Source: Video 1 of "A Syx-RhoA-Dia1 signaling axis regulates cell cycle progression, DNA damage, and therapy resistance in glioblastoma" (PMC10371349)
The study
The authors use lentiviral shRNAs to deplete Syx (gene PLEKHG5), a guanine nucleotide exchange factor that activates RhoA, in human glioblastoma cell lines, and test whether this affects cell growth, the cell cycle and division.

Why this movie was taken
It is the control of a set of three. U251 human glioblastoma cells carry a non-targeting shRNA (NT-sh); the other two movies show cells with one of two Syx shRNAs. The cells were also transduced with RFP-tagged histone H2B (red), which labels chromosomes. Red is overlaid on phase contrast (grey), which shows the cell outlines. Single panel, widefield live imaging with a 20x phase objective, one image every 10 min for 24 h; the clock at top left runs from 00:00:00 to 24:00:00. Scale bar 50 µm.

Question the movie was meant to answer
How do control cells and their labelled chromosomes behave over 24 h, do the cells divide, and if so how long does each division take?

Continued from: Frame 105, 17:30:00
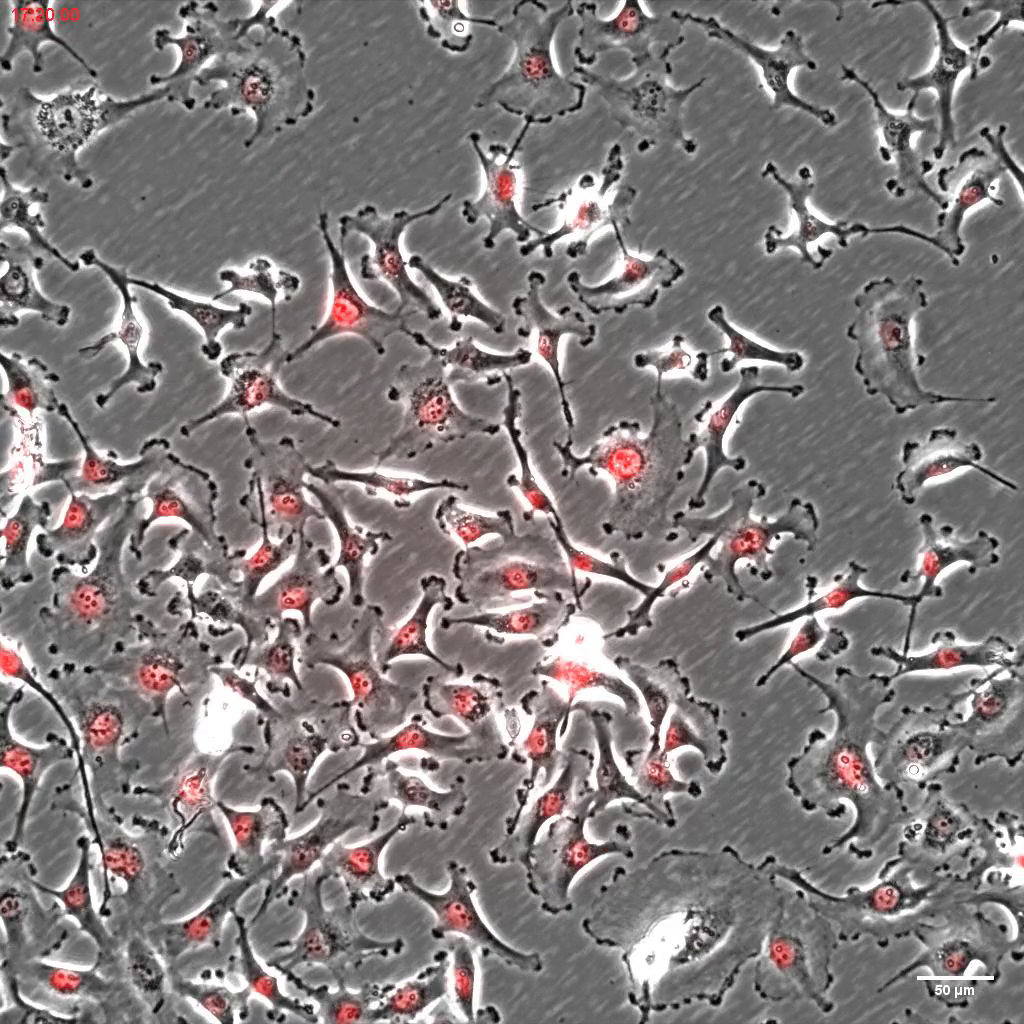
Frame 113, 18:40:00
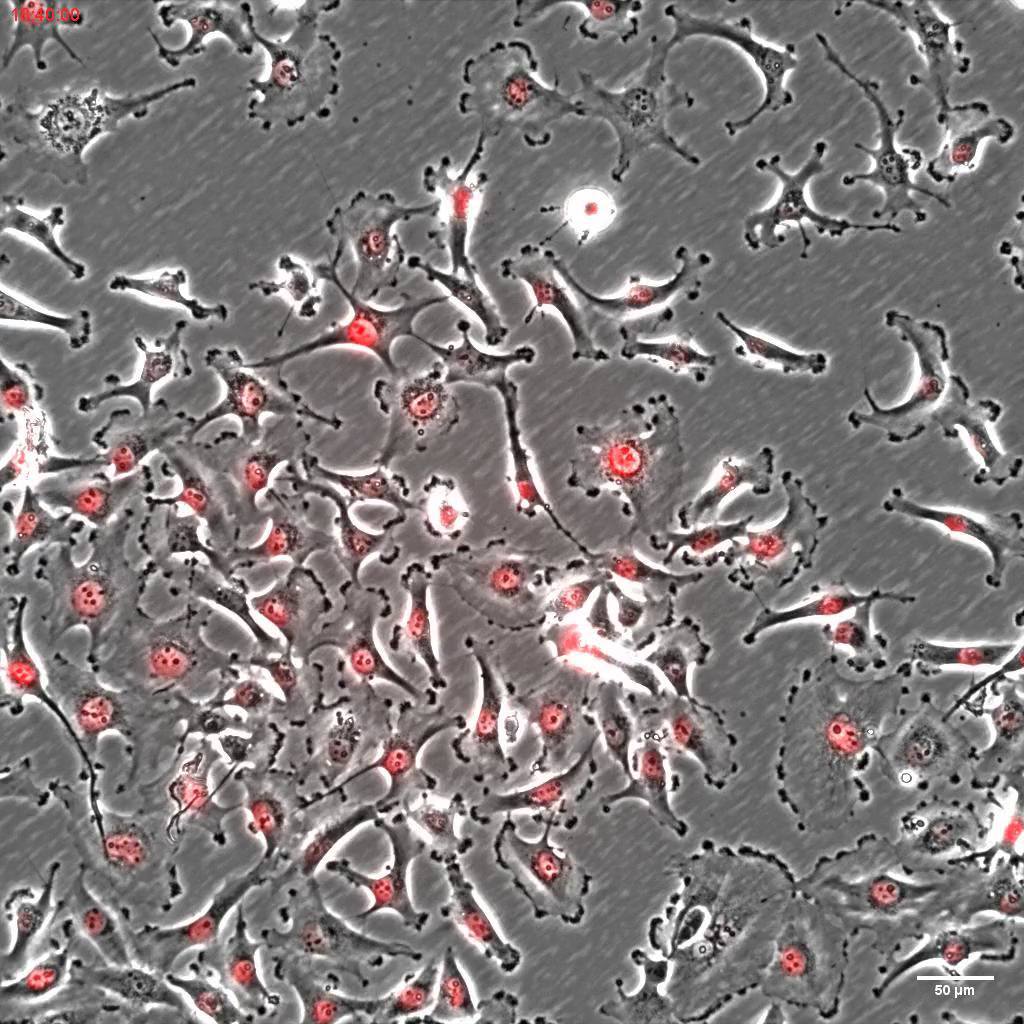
The mitoses I left open have mostly finished, while new cells enter. The ball just above the central mass becomes lobed by about 17:50, then respreads as two cells with facing concave sides by about 18:10, roughly an hour after rounding. Only one shows a clear H2B-positive nucleus. The stretched lower-left cell turns knobbly and also flattens into two daughters. The two-lobed body beside the giant flat cell finally flattens between 17:40 and 18:00 into two cells, each with its own nucleus visible in phase contrast and joined by a thin bridge. That is about 3 h after it rounded, so respreading can lag well behind furrowing.

Above centre, a contracted cell becomes a smooth ball by about 18:00. Its H2B is still a single compact mass at 18:40, so it is probably waiting before anaphase. A crescent left of centre contracts abruptly in the last 10 to 20 min, perhaps entering next.

Interphase cells keep switching shape: a broad cell at right draws into a deep crescent, while a lower-right cell spreads into a ruffled disc, again showing reversible polarity.

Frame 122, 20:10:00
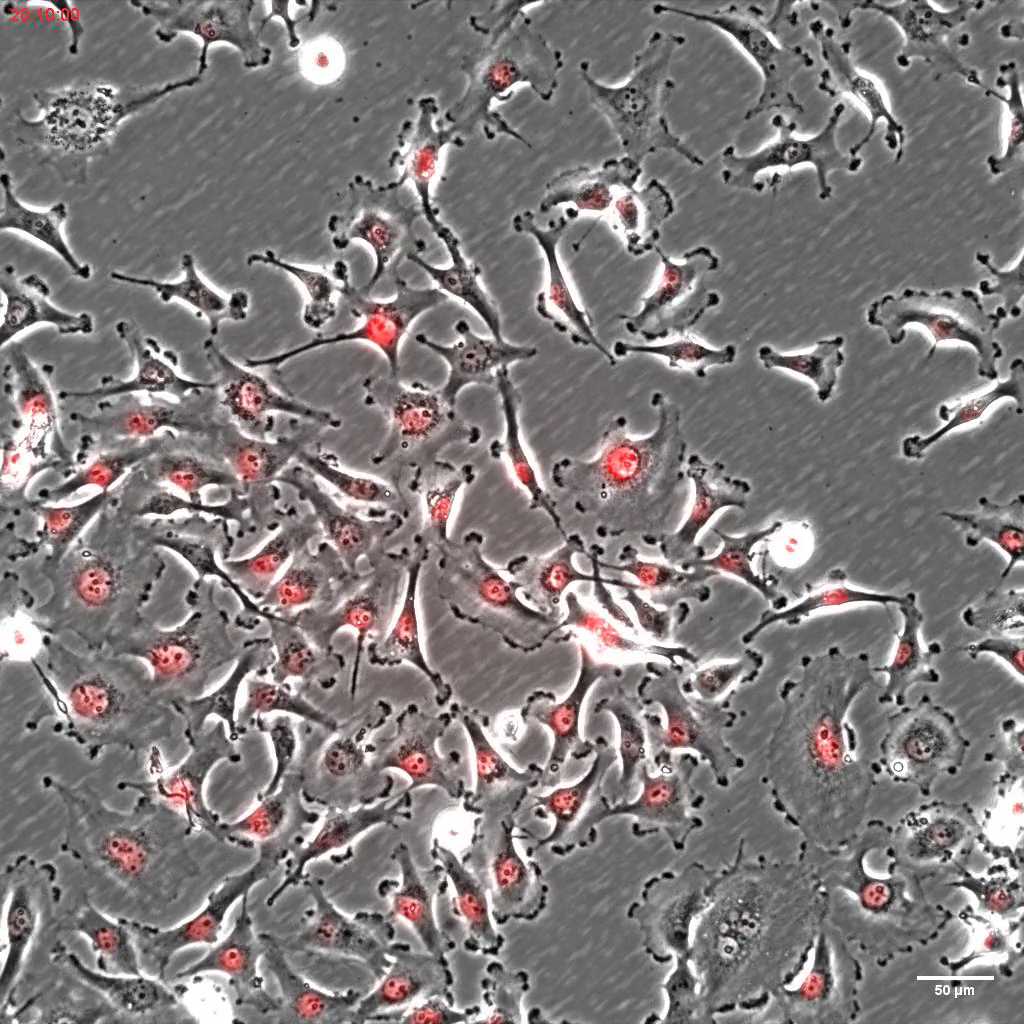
The control cells carry three mitoses to furrowing or separation and start four more, so cycling continues. The ball above centre, round since about 18:00, is two-lobed with two H2B masses by 18:50, and its two H2B-positive daughters are respreading by 19:40. Separation thus came about 50 min after rounding and reattachment within another 50, so it was indeed waiting before anaphase. A strongly labelled right-edge cell is a ball by about 19:10, stretches at 19:50 and holds two separate H2B masses by 20:10. A bottom-left cell, also a ball with compact H2B from 19:10, furrows at 19:50.

By 20:00 a flat cell near the top, a tailed cell at the left edge, a weakly labelled cell below centre and a cell right of centre are also round. The top cell has lost its nucleolar holes and compacted its H2B. The right-hand ball shows two close H2B spots at 20:10, but halo glare could split one mass, so I cannot call anaphase.

The crescent left of centre respreads with a single nucleus, so its contraction, which I suggested might precede mitosis, did not. A spindle cell to its right likewise shortens by 19:40, then refans, probably resetting polarity by actomyosin contraction.

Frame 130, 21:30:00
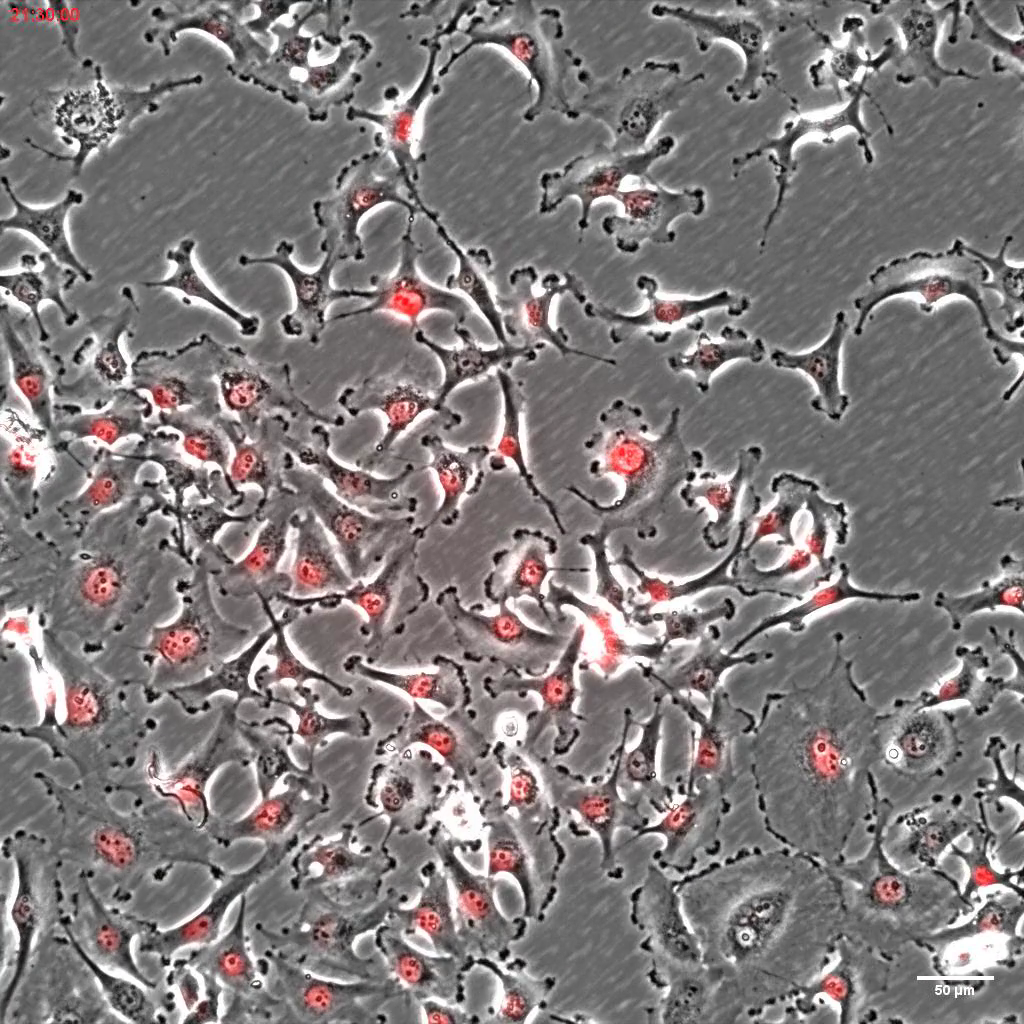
The control cells carry nearly all the open mitoses through to separation. The right-of-centre ball shows a single H2B mass at 20:20, so its two spots at 20:10 were not anaphase; it is two-lobed by 20:30 and respreading as an H2B-positive pair by 21:00. The top cell also furrows at 20:30, blebs around two nuclei and is two flat daughters by 21:30. The bottom-left and right-edge cells give pairs with separate H2B-positive nuclei by 20:20 to 20:40.

The left-edge ball stretches only at 20:50, along the line of its old tail. By 21:30 its two H2B masses lie far apart on that line, so retraction fibres probably helped orient the spindle or guide respreading. The cell below centre, also round since 20:00, is two-lobed by 20:50, then blebs strongly, its chromosomes mostly hidden by glare. A lower-right cell rounds by about 20:20, stretches at 20:50 and shows two H2B masses by 21:00, so it divides within about 40 min.

Above centre, one of the two recent daughters contracts near 20:40 but respreads with a single nucleolus-bearing nucleus: again contraction without mitosis.

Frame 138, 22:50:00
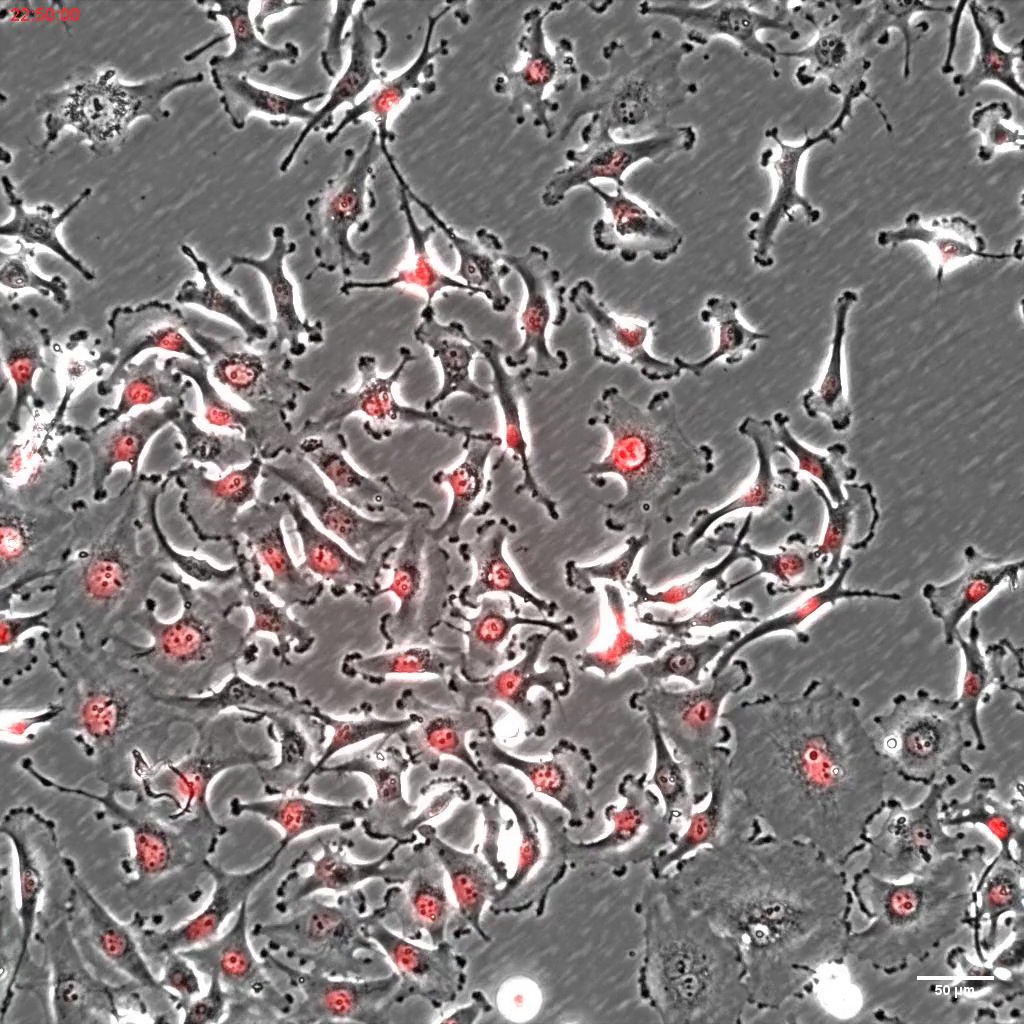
The control cells finish the open mitoses and start more near the end of the movie. The heavily blebbing cell below centre shows two faint H2B-bearing nuclei by about 21:40 and by 22:20 is two narrow, flattening bodies with facing concave sides, so it did divide, respreading about 2 h after rounding. The lower-right cell likewise flattens from about 22:00 as a pair with two nuclei, and the left-edge daughters settle as separate cells.

Two flat cells at the bottom contract by about 22:10 and are balls by 22:20. One still holds small, compact H2B at 22:50 and is probably before anaphase. The other is clearly two-lobed by 22:40, only about 20 min after becoming a ball, among the fastest here, though glare hides its chromosomes.

Interphase cells keep remodelling. In the left cluster, a cell advances and thins into a crescent, leaving a wide gap behind its concave rear. The broad upper-right crescent draws in its arms and thickens by 22:40. A similar thickening starts at left; earlier cases respread undivided, so neither is yet mitosis.

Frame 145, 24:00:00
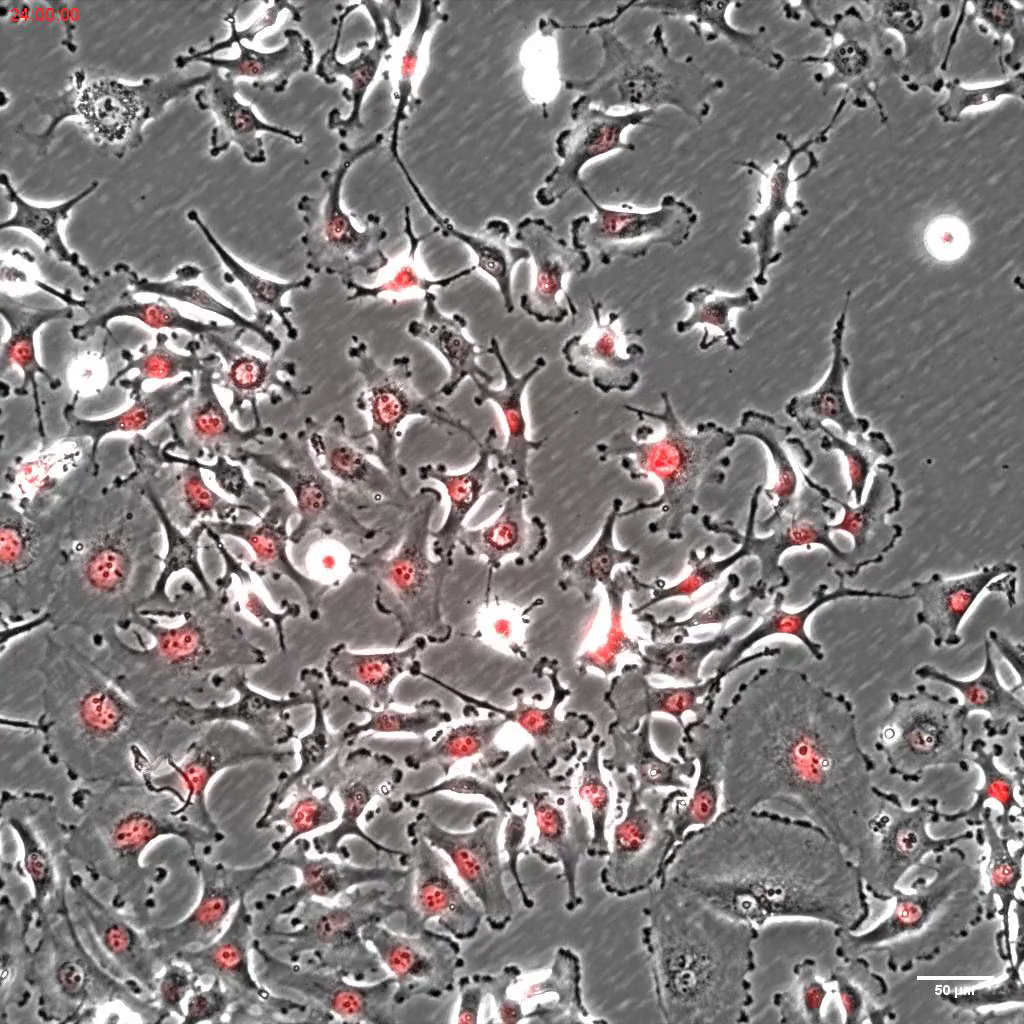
The control cells are still entering mitosis as the movie ends, and the thickening cells at upper right and left were entering it rather than just contracting. Both are smooth balls by about 23:40 to 23:50, with small, compact H2B at 24:00. Two flat cells near the centre, nucleolar holes visible at 22:50, contract by 23:40; one is a ball by 23:50, while the other still trails fibres at 24:00, its H2B compacted.

The top cell rounds by 23:20 and is two-lobed at 24:00, after the usual 40 min. At the bottom, the two-lobed cell has become two daughters with separate H2B-positive nuclei by 23:20. The neighbouring ball furrows at 23:00, about 40 min after rounding, and is respreading as a pair with two H2B masses by 23:50.

Over 24 h, then, these cells repeatedly divide: usually 30 to 40 min, and almost always 20 to 50 min, from ball to furrow, and roughly 1 to 2 h to respreading. Whether this timing depends on Syx needs the knockdown movies.

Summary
Control U251 cells, expected to retain Syx, alternate between crawling and dividing. Interphase cells spread with ruffled fronts and smooth, concave or tailed rears. Many reverse polarity or briefly contract, probably through actomyosin. For mitosis, a cell withdraws its lamella, becomes a ball often tethered by fibres, and compacts its H2B. After a wait probably set by the spindle checkpoint, it elongates, furrows, often blebs, and respreads as two cells.

The first two divisions, at the left and right edges, run from about 01:40 to 03:00, and a third finishes by 04:20. After a motile lull, mitosis peaks near 07:50, with about eight round or furrowing cells, dips near 09:00, and then continues asynchronously. The right-hand cell separates its H2B by 12:40 to 12:50. At 24:00 several cells are again round with compact H2B and one is two-lobed. H2B-positive nuclei rise from roughly 50 to 80, consistent with proliferation, though migration may contribute. I saw no clear death. RhoA activity was not measured, so Syx's role cannot be inferred from this movie.

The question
The movie clearly shows that control cells divide: H2B compacts, separates into two masses and ends in two interphase nuclei. The 07:50 frame shows many mitotic balls and one clear anaphase, 12:50 shows separated H2B, and the pair from the central spindle cell is apart at about 17:30.

Duration can be bounded to about 10 min. In some 49 divisions that could be followed, ball to first elongation or furrow takes 20 to 50 min, with a median of 30; one central cell took nearly an hour. Two H2B masses usually appear with the shape change or within 10 to 20 min of it, as glare allows. Rounding to respreading takes about 1 to 2 h, but about 3 h in the pair beside the giant flat cell. Ten-minute sampling, halo glare and weak H2B hide metaphase, exact anaphase onset and abscission.

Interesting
1. Sisters often respread with facing concave sides and crawl apart (08:40 to 09:00, 12:00). The former furrow side may become each daughter's rear. I am confident of the pattern, less so of the cause. Measure sister migration angles with a RhoA biosensor, and inhibit ROCK acutely after furrowing.

2. Retraction fibres may preserve the mother's shape, as reported in other cultured cells [PMC7614879]. The central spindle cell's daughters reoccupy its old processes (16:10 to 17:30), and the left-edge cell divides along its former tail (21:30). I am moderately confident, from two cells. Cut fibres by laser, or use micropatterns while imaging spindle orientation.

3. Some cells apparently never divide. The strongest-H2B cell and a granular upper-left cell remain single throughout, and very large flat cells occupy the lower right by 24:00. They could be slow-cycling, senescent or polyploid. The persistence is fairly clear, but 24 h may be shorter than a cycle. Use longer tracking with FUCCI, DNA-content measurement and senescence staining.

